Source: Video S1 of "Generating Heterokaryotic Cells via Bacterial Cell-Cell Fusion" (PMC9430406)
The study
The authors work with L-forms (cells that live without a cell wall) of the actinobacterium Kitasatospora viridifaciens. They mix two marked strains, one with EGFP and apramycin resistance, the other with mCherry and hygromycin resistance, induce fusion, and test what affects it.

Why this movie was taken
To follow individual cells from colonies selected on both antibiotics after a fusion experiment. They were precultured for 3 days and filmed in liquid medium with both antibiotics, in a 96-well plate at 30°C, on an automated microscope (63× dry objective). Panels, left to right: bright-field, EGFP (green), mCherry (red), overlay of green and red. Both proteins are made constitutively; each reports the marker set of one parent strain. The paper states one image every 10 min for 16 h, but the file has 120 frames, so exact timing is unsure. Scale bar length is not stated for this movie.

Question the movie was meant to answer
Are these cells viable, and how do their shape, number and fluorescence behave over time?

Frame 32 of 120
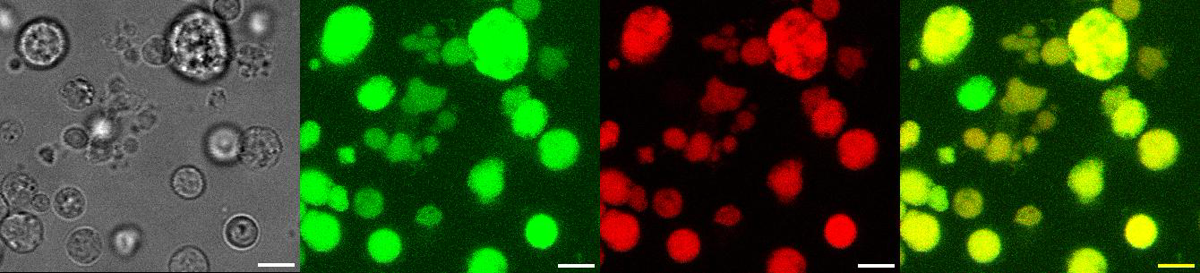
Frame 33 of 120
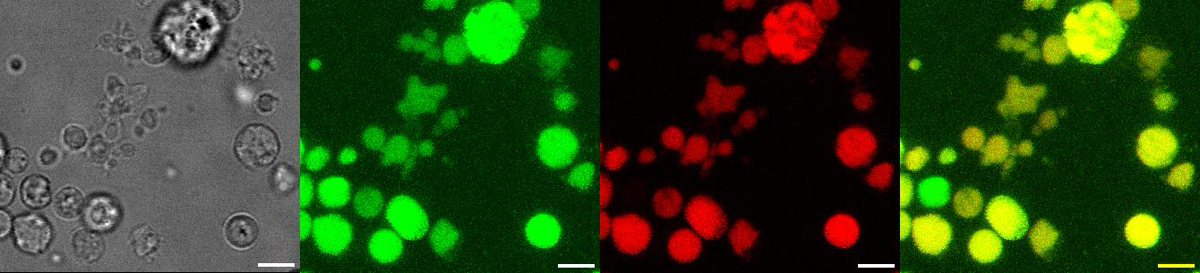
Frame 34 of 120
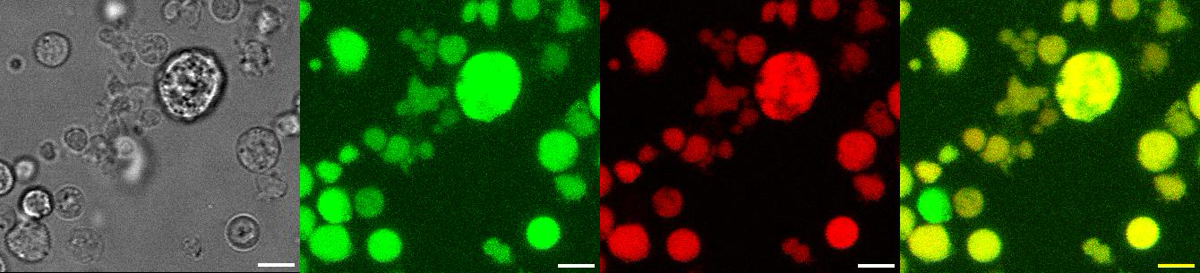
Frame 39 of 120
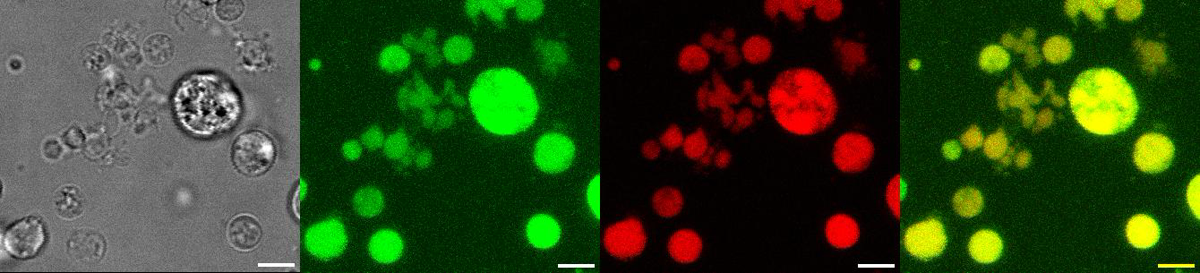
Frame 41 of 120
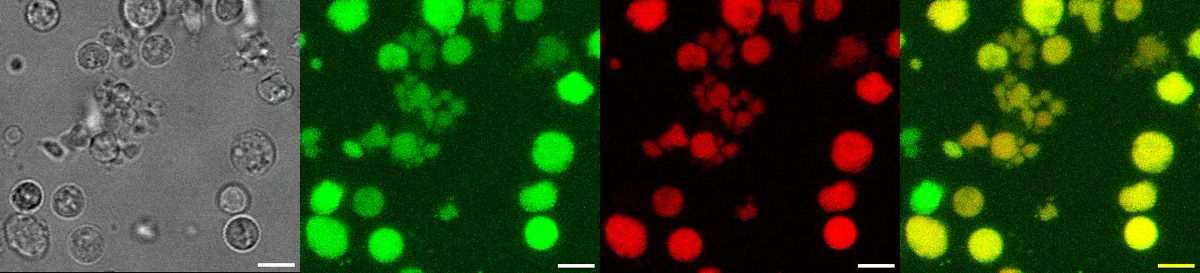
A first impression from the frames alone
EGFP and mCherry uncouple: growing fragments add mCherry while EGFP is lost and not replaced. Seen: the central fragments shift from double-positive to mCherry-dominant while the mCherry-filled area expands. The sphere that settles above the right-hand resident around frame 45 shifts more slowly without clear growth, and late drifting arrivals are still EGFP-rich. Known: EGFP and mCherry can differ in bleaching, maturation and acid sensitivity. Inference: bleaching accounts for part of the loss, since cells with the shortest stay in the field look brightest in EGFP, but the stronger loss in growing cells suggests dilution with poor EGFP replacement. For two proteins described as constitutive, that is unexplained. Loss or silencing of the EGFP marker set, lower cytoplasmic pH, or impaired EGFP maturation in crowded cells are candidates.

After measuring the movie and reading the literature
Growing fused cells shift from yellow to red
Fused wall-less bacteria that start out equally green and red look mostly red after many hours of growth under the microscope, but settled cells nearby also lose green, so fading of the green protein plus thinning-out by growth is the likeliest reason and a true halt in making it is not shown.

First, what is missing. No field was left unexposed, and no green-only strain was filmed at the same light dose. The cause of the green loss is therefore inferred, not shown.

The shift itself is real. These fused, wall-less bacteria carry one parent's EGFP and the other's mCherry. In 4 of 4 growing clumps (three here; one in the Fig 3 movie) the green-to-red ratio drops from about 1 to 0.22-0.28. In the central patch, summed green falls from 350k to 139k while summed red rises from 379k to 608k, so more than dilution is involved. Local background correction agrees.

The growing cells are not alone. All 12 tracked residents lose green. The bright spheres that seemed to resist were clipped at the top of the green display. Cells passing through keep a ratio near 1, although only four unsaturated ones exist in the last period. Loss therefore follows time in the field, as bleaching would; slow protein loss in settled cells would look similar.

Three measurements went against a simple story. Summed green first rises in the 3 clumps that could be followed early, peaking at frames 34-43, so green is either made then or carried in by arriving cells. Resident red dips early in 3 of 3 unsaturated spheres and then recovers, which constant bleaching does not explain. And the surviving cell in the lysis movie fades red-first, so relative fading depends on settings.

Is there also a shortage of new green protein? From frame 49, equal production would require fading at 0.023-0.034 per frame, against about 0.008 in residents. But fits over the longest spans are poor and disagree: near-zero green production in two clumps, above red in two. Residents initially fade at up to 0.0105 and slow later, perhaps because they too resynthesise green. A late deficit is possible, not demonstrated.

Loss of the green chromosome is unlikely: both antibiotics were present and 0 of 67 late blobs stayed green-rich, although nothing was genotyped. Local acidity is untested.

Fig 3 already shows the clump turning red, while its legend says fluorescence was maintained. Figs 1, 2, S2 and S7 add no time course. The nearest mechanism, vitamin-accelerated EGFP bleaching, is published; GFP/mCherry divergence in a changing cytoplasm is too. I judge this a reporter effect of a known kind. Its use is practical: red cells at the end of such movies should not be read as having lost the green parent's markers.

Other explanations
(1) Real shortfall of functional EGFP in growing cells (expression, maturation, turnover): about 0.12. For: late-window model gap in 3 of 3 clumps here; best fits near zero production in 2 of 4. Against: best fits above 1 in the other 2 of 4, summed green rises early in 3 of 3, and bleaching in growers was never measured. (2) Lower pH in clumps: about 0.05. For: EGFP is more acid-sensitive (established knowledge). Against: isolated spheres fade too and transients stay green; local pH untested. (3) Loss/segregation of the green-apramycin chromosome: about 0.04. For: the paper reports segregation without antibiotics (Fig S2C). Against: both drugs present, and 0 of 67 blobs at f70-119 stayed green-rich where sorting should give both kinds. No genotyping of these cells is available. (4) Display or instrument artefact for the whole effect: about 0.04. Against: no repeated frames, panels within 1 px, stable transients. But saturation makes bright residents look too stable, and linearity of the display is unknown.

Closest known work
Nearest: PMC9430406 (the source, opened): the same shift is visible in Fig 3 but not described. PMC3528736 (opened, passages): riboflavin and pyridoxal speed EGFP bleaching in live human cells; same proposed cause, no growth or mCherry comparison in what I read. PMC2994887 (opened, passages): GFP and mCherry signals diverge during B. subtilis sporulation because the cell interior changes; same warning, different process. PMC10813599 (opened, passages): fluorescent proteins compared in B. subtilis L-forms; no such shift in the passages read. PMC7871415 and PMC6469415 (abstracts only): bleaching as a routine time-lapse problem; random loss of alleles without selection in a polyploid bacterium. Left as new: only the measured size of the shift in fused L-form clumps and that settled spheres share the green loss.

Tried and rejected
Rejected: lamp/filter drift (transients), repeated frames, misregistration, background rise, growth dilution alone (summed green falls late), and residents keeping their green (0 of 12 do; the seemingly stable ones clip). Tested on second look and failed: that green is not replaced from the start (summed green rises early in 3 of 3), that red is flat throughout (early dip in 3 of 3), and that one model proves a production deficit. Limits: two residents (top sphere, 13 to 15 px radius, and the one at (93,45), 15 to 18 px) enlarge, so are not clean non-growers; the tiny sphere is the only size-matched one, with a noisy rate (-0.008 by mean, -0.011 size-corrected). The ragged cell leaves its box after f104. Scatter of blob G/R at f119 (CV 0.49) not interpreted. ROI sums include passing cells, reduced by low-percentile smoothing.

